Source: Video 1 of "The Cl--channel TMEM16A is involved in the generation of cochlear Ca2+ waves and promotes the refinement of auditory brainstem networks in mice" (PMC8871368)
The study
The authors delete Ano1 in the mouse inner ear (floxed Ano1 crossed with Pax2-Cre, called cKO) and compare cKO mice with wildtype littermates in the cochlea and auditory brainstem.

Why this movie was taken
To look at cell volume in the inner supporting cells of Kölliker's organ, using label-free DIC time-lapse imaging of acutely isolated cochleae (wildtype is P7), without any dye. Top view of part of a cochlear turn, ×25 objective. Upper panel: 'wt mouse'; lower panel: '16A KO mouse' (cKO littermate). Side bars mark Kölliker's organ (KÖ) and the inner hair cells (IHC). These are difference images: each frame is compared by subtraction with the average of the five preceding frames, so the signal reports recent change in light scattering, not structure alone. The caption notes erythrocytes moving in a blood vessel at the bottom of the video. One image per second, played at seven images per second; no clock or scale bar.

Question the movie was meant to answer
Is there any change in light scattering in the supporting cells over time, where, and does it differ between the two genotypes?

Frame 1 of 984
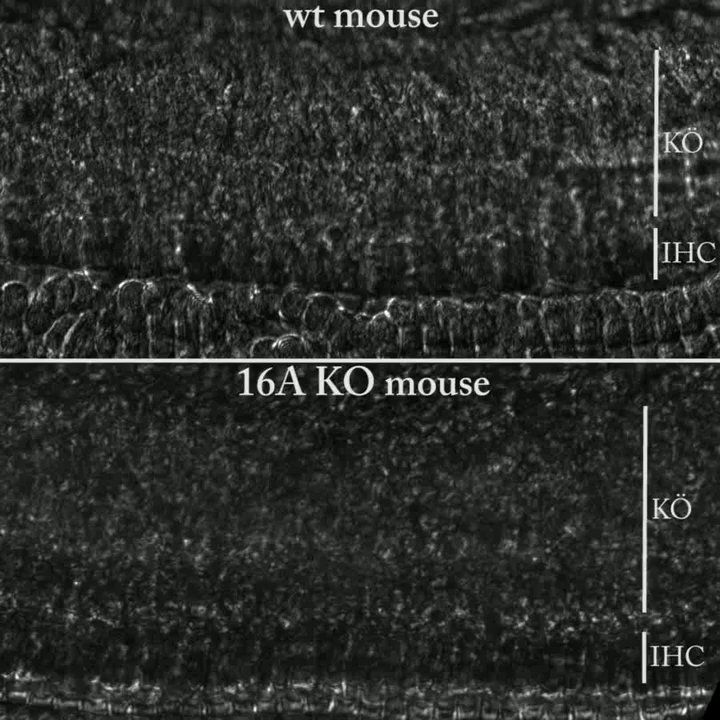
Kölliker's organ is a transient epithelium of tall inner supporting cells beside the inner hair cells (IHCs), and before hearing begins it drives the cochlea without sound. In work on other preparations, these cells spontaneously release ATP, which acts on their own purinergic receptors (mainly P2RY1) and raises Ca2+. Ca2+ opens TMEM16A, Cl- leaves with K+, water follows, and the cells shrink (PMC7015667). The released K+ depolarizes nearby IHCs, which excite auditory nerve fibres in bursts, and the shrinkage widens the extracellular space so that K+ clears faster. Gap junctions and spreading ATP recruit neighbouring cells; without connexin 26, shrinkage events persist but spread less far (PMC10298803).

Because shrinkage alters how cells scatter light, a volume change should appear here as a coherent patch of signal. The comparison asks whether supporting cells lacking TMEM16A can still produce one.

This first image cannot say whether either epithelium is active. No earlier images exist to subtract, so the fine grain of Kölliker's organ, the outlines of rounded and columnar cells beyond the wildtype IHCs, and the regular row beyond the mutant IHCs, where the caption places a vessel, are most likely standing tissue texture. The wildtype grain is about 1.6 times stronger than the mutant's. A volume change of the same size might therefore give a weaker signal in the mutant.

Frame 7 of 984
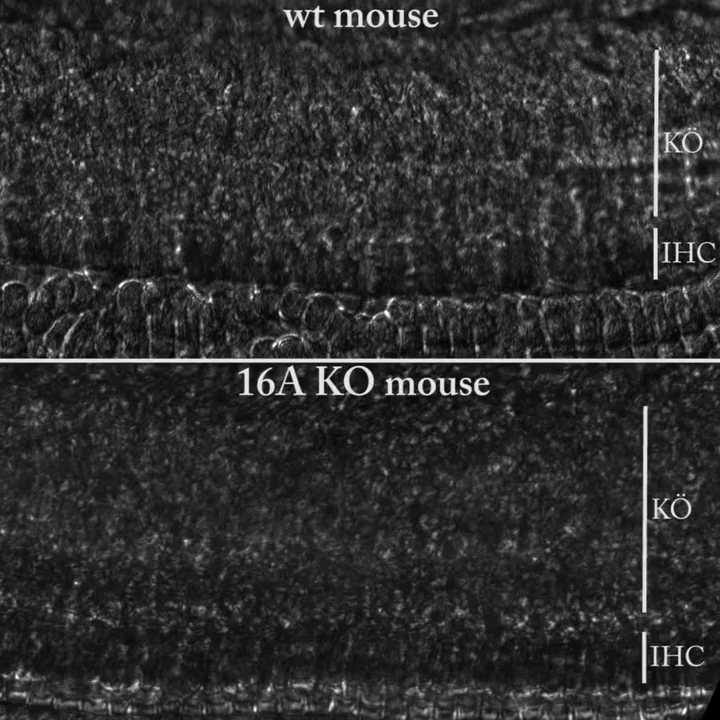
Neither the wildtype nor the TMEM16A-deficient supporting cells can be judged over this interval, because no new image of them arrives. The fine grain of Kölliker's organ and the outlines of the cells beyond the IHCs keep exactly the same pattern in both genotypes, and living cells recorded a second later would not repeat it so perfectly. The first acquired image is being held, before the full five-image reference exists, so fixed tissue texture still fills it. The stronger wildtype grain is therefore not evidence of greater activity.

In other preparations, ATP-driven shrinkage comes in discrete events separated by quiet periods. The absence of an event here says nothing about either genotype: whether the wildtype cells are between ATP releases, and whether the mutant cells can respond, both remain untested.

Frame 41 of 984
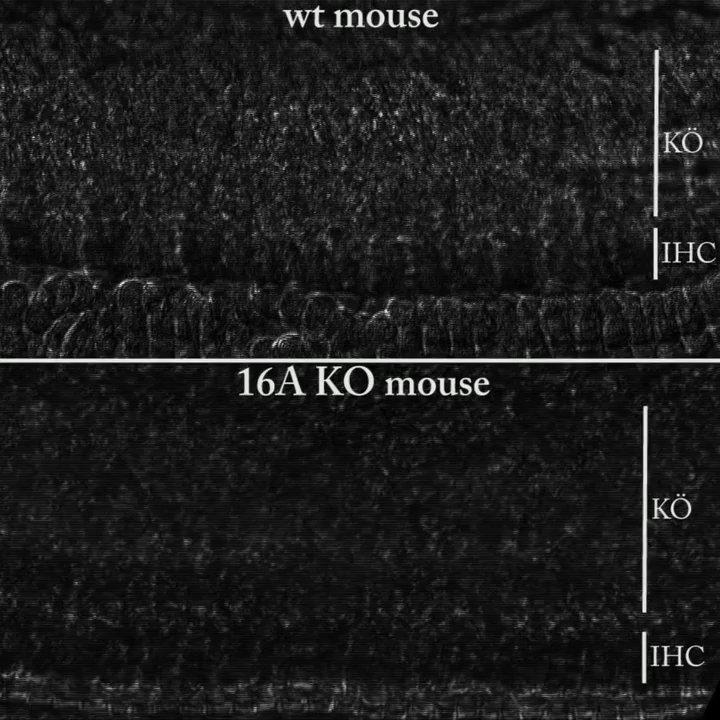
Supporting cells in the central part of the wildtype Kölliker's organ may be starting to change volume, though this is not yet a clear event. Their region keeps fine, bright grain, partly in a new arrangement, while most of the surrounding tissue dims. If this is real, ATP-triggered Cl- and water loss in a group of coupled cells is the likely cause, but the patch has no clear border and has not been seen to spread or fade. The TMEM16A-deficient supporting cells show no comparable local patch.

The general dimming is not cells falling quiet together. It affects both separate preparations and also the cell outlines beyond the IHCs, after the pattern had stayed the same for much of the interval. This fits the earlier suspicion that the first images carried fixed tissue texture, now partly subtracted away. The genotypes still cannot be separated on this evidence.

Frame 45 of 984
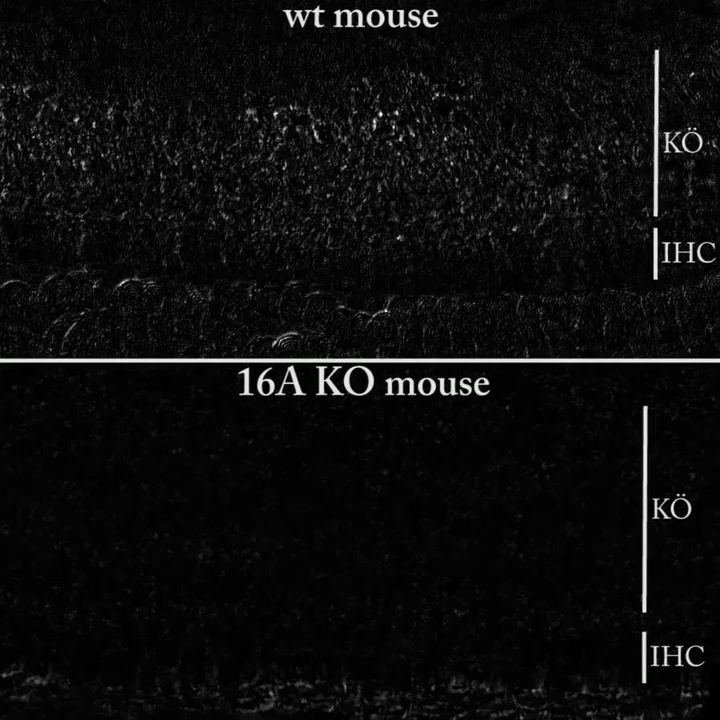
Wildtype supporting cells in a central group are probably beginning to change volume, while the rest of their epithelium shows mostly leftover texture. Fine, bright grain persists through the middle of Kölliker's organ and thins out toward the IHCs, but the outlines of cells beyond the IHCs persist with it, in the same pattern as at the start. Broad grain of that kind is better explained by fixed structure not yet fully subtracted, or by slight tissue shift, than by supporting cells shrinking everywhere. The central group stands somewhat above this background, as ATP-evoked Cl- and water loss in a few coupled cells would, though it still has no clear border.

The TMEM16A-deficient Kölliker's organ is almost dark, without a comparable patch. Its cochlea still gives signal in the row beyond the IHCs, so the panel is not simply blank; the signal there has changed its pattern, which moving erythrocytes would explain.

The abrupt dimming in both preparations remains best explained by better subtraction of fixed texture. The mutant texture disappears more completely, so the genotypes cannot yet be compared at this moment.

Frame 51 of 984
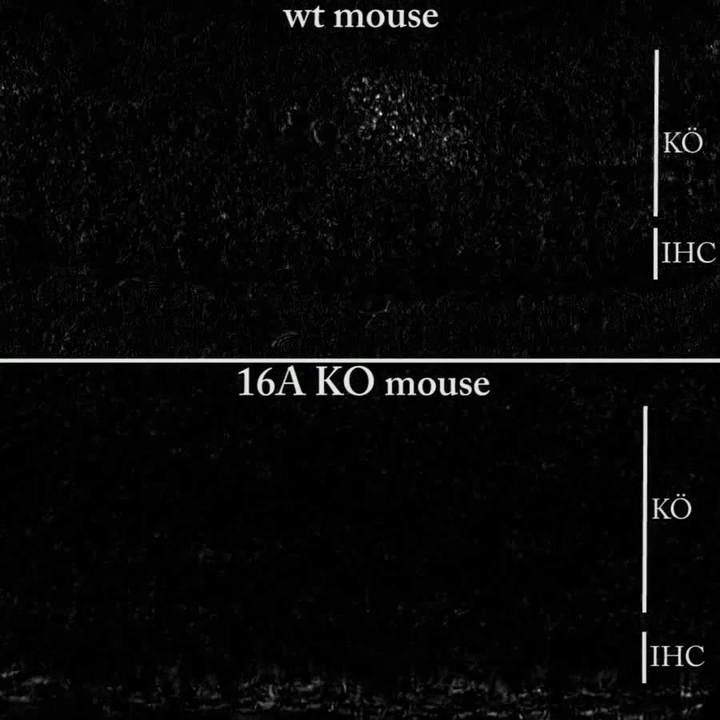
A discrete group of wildtype supporting cells is now changing volume, the first clear local event in this movie. They form a compact, bright-grained patch in the part of Kölliker's organ farther from the IHCs, while the epithelium around them is nearly dark. The same region already stood out in the previous view, so the event probably began a little earlier. The likely cause is local ATP release raising Ca2+ and opening TMEM16A in coupled neighbours, which then lose Cl-, K+ and water. The difference signal shows recent change but cannot by itself tell shrinkage from recovery.

The grain elsewhere in the epithelium has faded together with the cell outlines beyond the IHCs, as expected of leftover texture, so the patch is now the only part that behaves like active cells.

The patch does not visibly reach the IHCs. The TMEM16A-deficient supporting cells show no such patch, consistent with a need for the channel, but one event is not yet a reliable comparison.

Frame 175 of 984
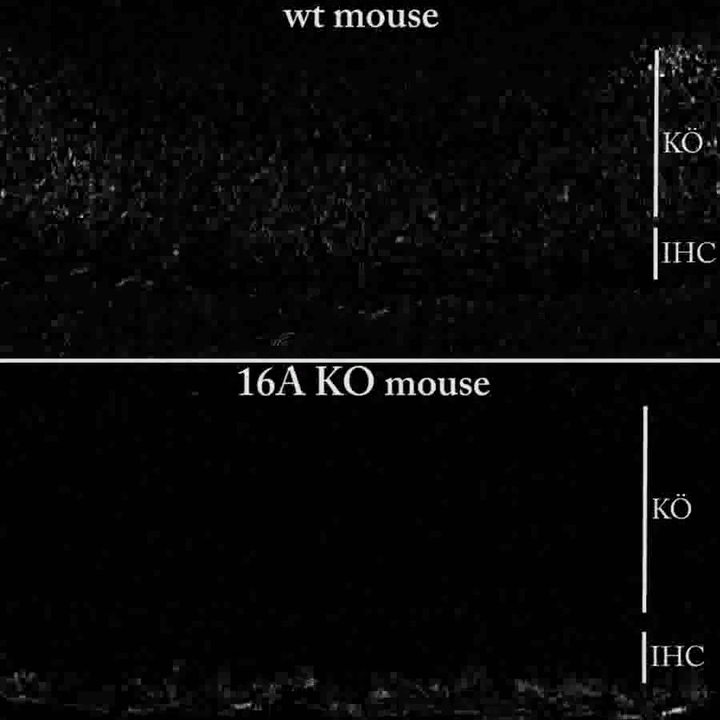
Wildtype supporting cells change volume in several separate parts of Kölliker's organ, fall quiet, then start again elsewhere. The earlier patch widens into a short band on the side away from the IHCs. As it fades, scattered points far along that same margin fill in to a second band toward one end of the turn, across a gap, and an arm from this band reaches toward the IHCs. A small group beside the IHCs flickers near the other end, where broader activity appears last as the second band fades. Each group could recruit neighbours through ATP and gap junctions, but the gaps favour separate foci over one travelling front. After a nearly dark pause of several seconds, two distant groups start together, and signal now occupies several regions, including the IHC side, where released K+ would probably depolarize hair cells.

TMEM16A-deficient supporting cells produced no patch, which strengthens the genotype difference. Two tiny spots briefly brighten at the border with their IHCs, no larger than a few cells, without spreading. The silence does not show that their ATP release or Ca2+ signals are absent.

The ever-changing signal beyond the mutant IHCs fits erythrocytes in the vessel; it also shows that this panel can register change.

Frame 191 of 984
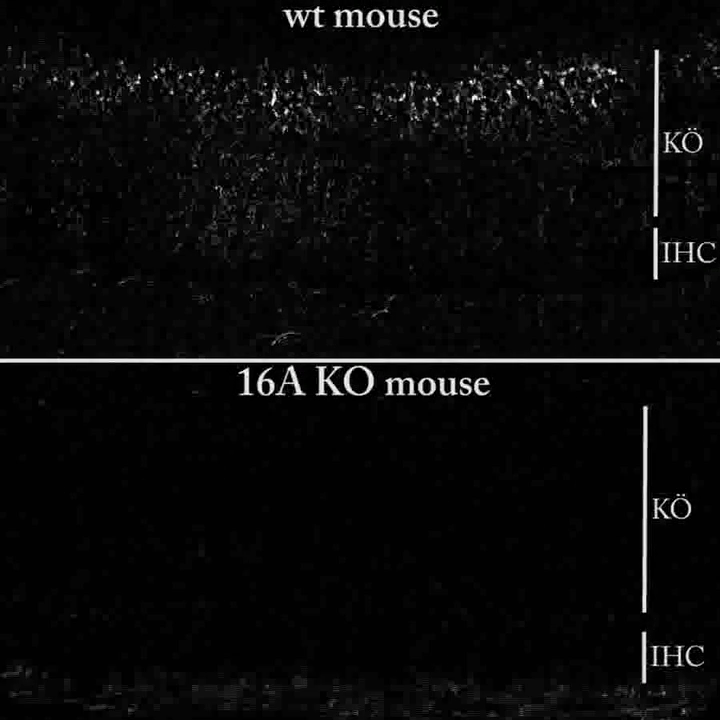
Wildtype supporting cells shift their volume change to the margin of Kölliker's organ farthest from the IHCs, where it becomes a nearly continuous band along most of the visible turn. For a moment about two thirds of the epithelium is changing at once, from that margin to the IHC side. Activity at the margin was already present at one end of the turn; the opposite end and scattered points mid-turn then join before the band fills in, while the starting end fades. This fits ATP and gap junctions recruiting neighbours, but from several foci rather than one travelling front. Cells nearer the IHCs mostly settle, leaving one central group still active, so any K+ reaching hair cells is probably becoming confined to that stretch.

Cell outlines beyond the IHCs sharpen slightly while the event is broadest. Some of the band could therefore be tissue tugged by shrinking cells, or cells reswelling, but the outlines change far less than the band does.

TMEM16A-deficient supporting cells again form no patch, supporting a need for the channel. The signal beyond their IHCs weakens, probably because fewer erythrocytes move or they move less, with no accompanying change in Kölliker's organ.

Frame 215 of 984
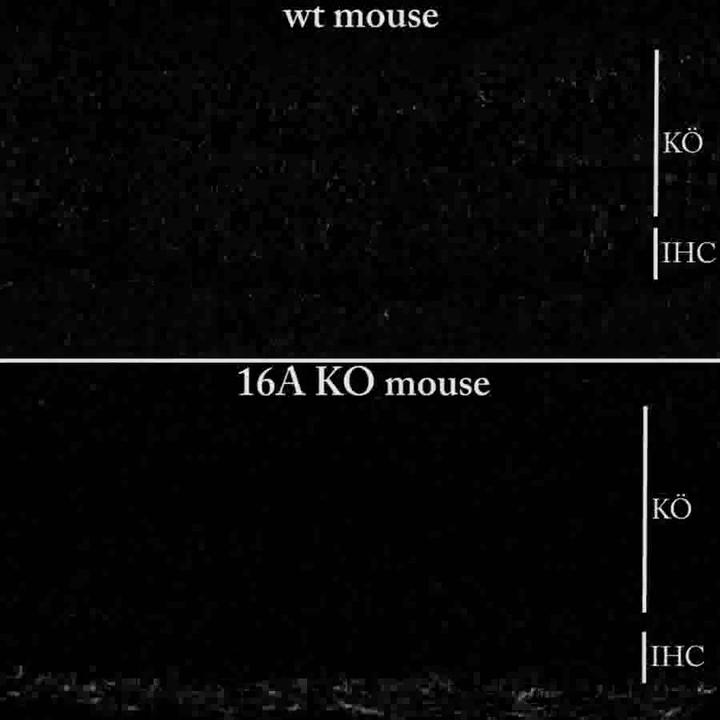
Wildtype supporting cells end their volume event and return to a near-steady state, but not all at once. The band at the margin farthest from the IHCs collapses first and abruptly. The central group outlasts it by a second or two, then shrinks and fades until only scattered weak points remain. This order fits groups of coupled cells finishing separately, probably as ATP is broken down, Ca2+ falls and TMEM16A closes. Because each image is compared with the five before it, cells that shrink and stay shrunken also go dark within about five seconds. Darkness therefore means only that volume has stopped changing quickly, not that it has recovered.

Faint cell outlines beyond the wildtype IHCs vanish together with the band, so some of its brightness may have been a brief tissue shift or tug. The central group's persistence is harder to explain that way.

TMEM16A-deficient supporting cells stay silent while erythrocytes probably keep moving in the vessel beyond their IHCs. With both epithelia now quiet, this moment alone would not distinguish the genotypes; the preceding wildtype event does.

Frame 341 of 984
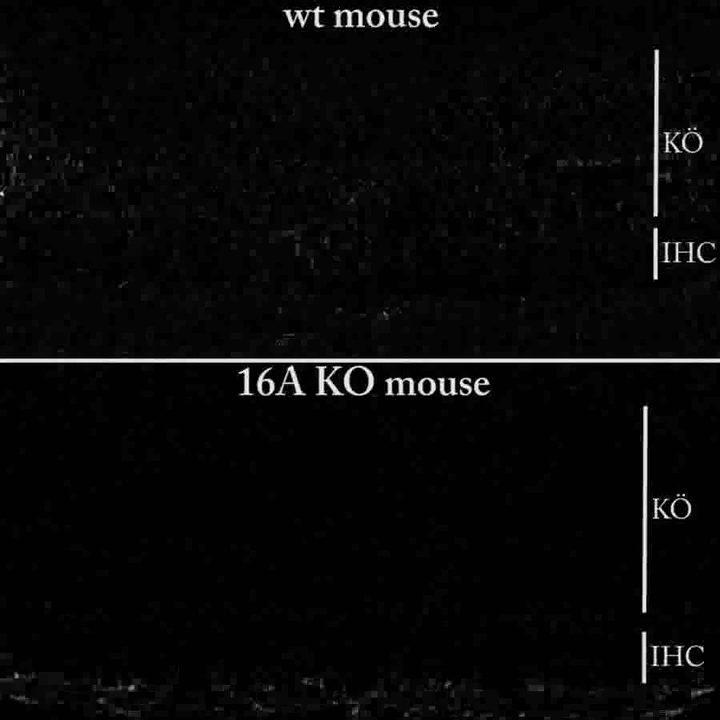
Wildtype supporting cells complete another volume event and are almost quiet again. A small group on the IHC side of Kölliker's organ changes first and falls silent. A larger group then appears mid-turn, also near the IHCs, and widens to fill much of the organ's width, with activity at the far margin and further along the turn. The mid-turn cells go dark while that further region brightens, then it fades too. This sequence fits ATP and gap junctions recruiting neighbours, whose Cl- and water loss slows in turn, though the separated groups could be independent foci. Unlike the first patch, this event begins near the IHCs, so no single fixed site starts them all. Cell outlines beyond the IHCs stay dim throughout, which argues against tissue drift.

A weak group now at the opposite end of the turn may be a new start.

TMEM16A-deficient supporting cells again form no patch while erythrocytes probably keep moving nearby. Repeated wildtype events make chance timing a poorer explanation, although this is still one preparation per genotype.

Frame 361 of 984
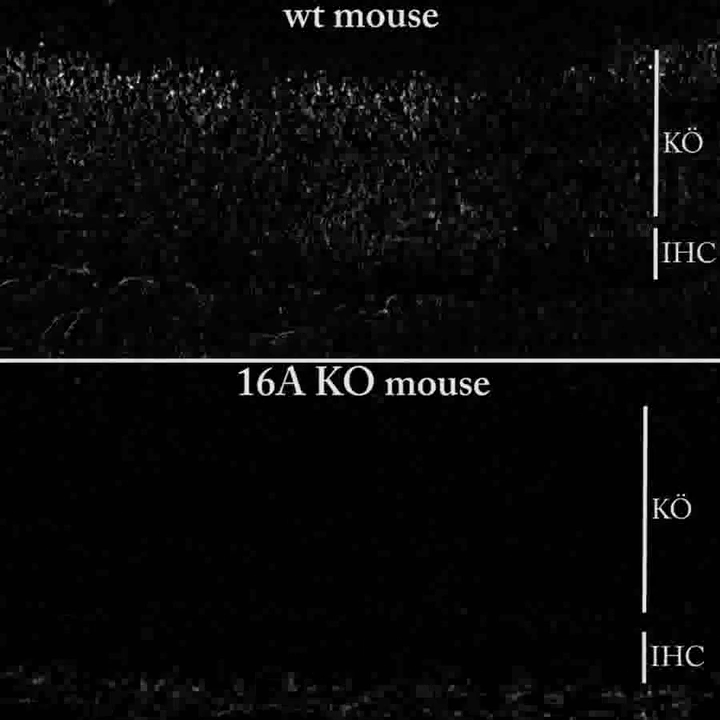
Wildtype supporting cells launch a large new volume event, and the weak group at one end of the turn proves to be its first visible part. From there, activity widens across Kölliker's organ to the margin farthest from the IHCs. That group lies at the edge of the view, so the event may have started among cells beyond it. Mid-turn cells join early in two separate places, at that margin and on the IHC side, before both groups strengthen and grow. The far margin changes most and, late on, also lights up at the opposite end, across a quiet gap. Patchy recruitment fits ATP and gap junctions triggering Cl- and water loss at several foci better than one smooth wave. K+ released on the IHC side could depolarize nearby hair cells.

Cell outlines beyond the IHCs sharpen too, mostly alongside the active stretch, so shrinking cells may be tugging their neighbours. Some marginal signal could be such movement rather than volume loss.

TMEM16A-deficient supporting cells remain silent while the vessel signal beyond their IHCs weakens and partly recovers, again supporting a need for the channel.

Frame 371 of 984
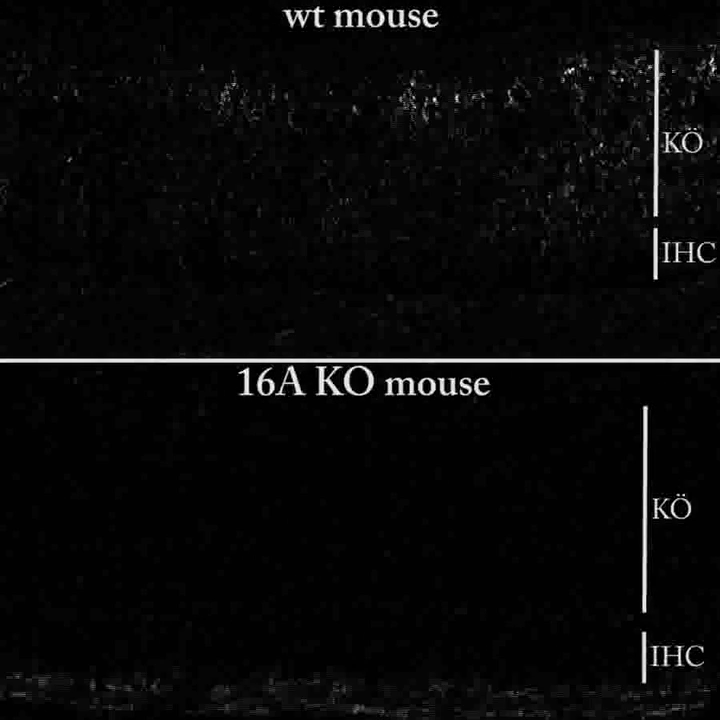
Wildtype supporting cells pass their volume event along the turn: the end where it began falls quiet while cells at the opposite end join in. Cells inside Kölliker's organ at the starting end settle first, as activity along the far margin reaches into the quiet gap. That margin then breaks into small groups, and at the opposite end activity extends from the margin toward the IHC side. This order fits ATP and gap junctions recruiting fresh cells while Cl- and water loss slows in those that responded earlier. The opposite margin was active before the gap began to fill, however, so a separate focus there remains possible. Any K+ reaching IHCs has probably shifted along the turn too.

Cell outlines beyond the IHCs nearly vanish even as the newly active end strengthens, so tissue movement explains this late activity poorly.

TMEM16A-deficient supporting cells stay silent while signal from the nearby vessel keeps changing, so the genotype difference holds through another large wildtype event.

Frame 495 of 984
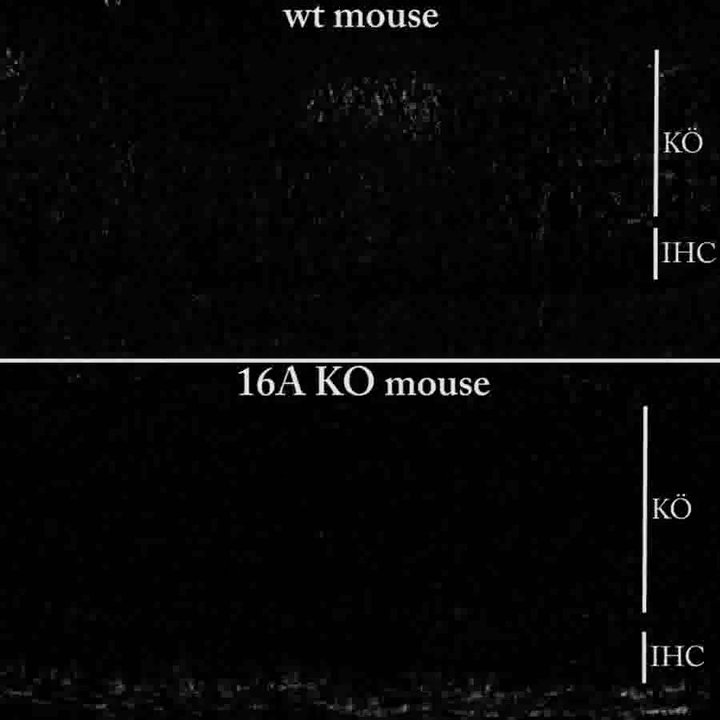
Wildtype supporting cells finish the large event, run another through Kölliker's organ, and after a pause begin again in a compact mid-turn group at the margin farthest from the IHCs. The end that joined last fell quiet while a small group changed near the opposite end. After a near-silent pause, a broad mid-turn group appeared on the IHC side. Activity then left mid-turn in both directions: weakly toward one end, strongly toward the recently active end, where cells responded across most of the organ's width. This sequence fits recruitment by ATP and gap junctions, though separate foci remain possible. Cell outlines beyond the IHCs sharpened briefly at its height, so some movement of the tissue accompanied it.

Cells at the recently active end have thus changed volume twice, so the process is reversible or at least not exhausted. Between events they probably reload Cl-, regain water and reset their Ca2+ stores; slow reswelling could escape this difference signal. K+ released on the IHC side would probably have depolarized different hair cells in turn.

TMEM16A-deficient supporting cells still form no patch while nearby vessel signal persists, so the contrast now spans several wildtype events. The only change near them is two tiny spots at the IHC border, at the same place as before, which brighten and fade without spreading.

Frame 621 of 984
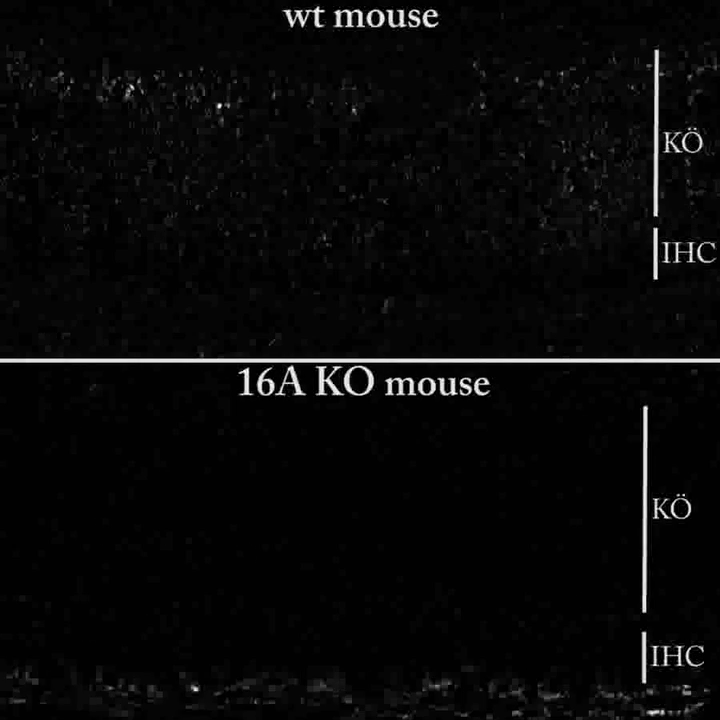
Wildtype supporting cells run two more large volume events, separated by near-silence, and the second is now moving from the inside of the epithelium to its margin. The compact mid-turn group grew into the first: change filled Kölliker's organ from the far margin to the IHC side, over one end and the middle of the turn, then nearly stopped.

A small central group reaching the IHC side came and went alone before the second event appeared at both ends of the turn. Both active regions then lay closer to mid-turn, with a quieter gap between them. Two separate ATP foci, each recruiting neighbours, explain this better than one wave, although either could have entered from cells beyond the view. Activity inside the organ is now fading, except for a weak group reaching toward the IHCs on one side, while on the other side isolated points along the far margin have joined into a strengthening band. Some of this signal may be slower Cl- and water loss, or reswelling.

TMEM16A-deficient supporting cells remain silent beside the persistent vessel signal, so the difference survives two further events, though whether their ATP and Ca2+ signals continue cannot be seen here.

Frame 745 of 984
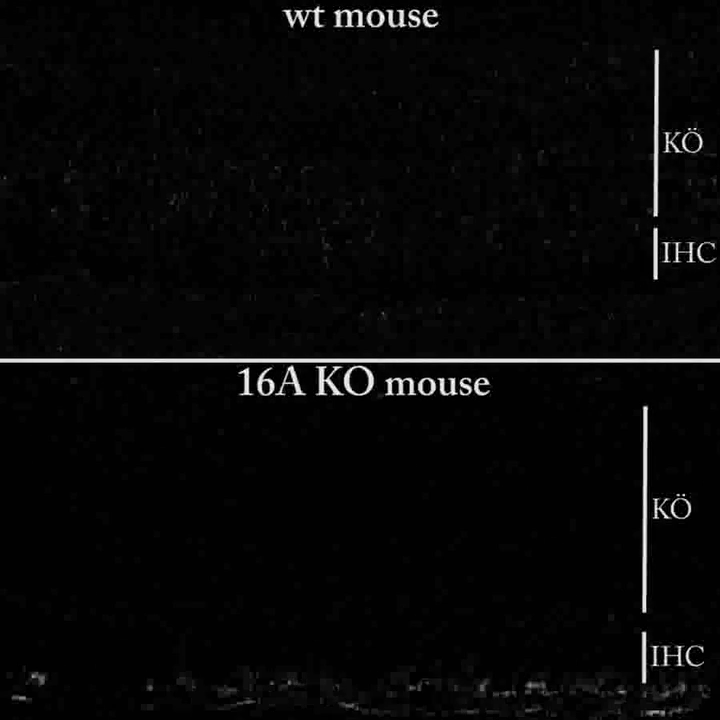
Wildtype supporting cells extend the far-margin band along the whole visible turn, then pass a second, deeper activity from one end to the other before falling nearly silent. While the band is at its brightest, cells inside Kölliker's organ respond only at one end, across to the IHC side. The band then breaks up within about two seconds. The deeper activity appears next in mid-turn near the IHCs, then as a compact, strong group spanning almost the full width of the organ further along, and finally at the opposite end, mainly in the half nearer the IHCs. It crosses about three quarters of the visible turn in roughly 14 seconds.

This consistent direction is the best evidence yet for recruitment by spreading ATP and gap junctions, with Cl- and water loss slowing behind it. K+ released along this path would probably depolarize successive IHCs. Cell outlines beyond the IHCs stay dim throughout, so tissue drift is unlikely.

TMEM16A-deficient supporting cells form no patch while vessel signal continues. With the wildtype now showing only faint scattered points, the contrast rests on the preceding event.

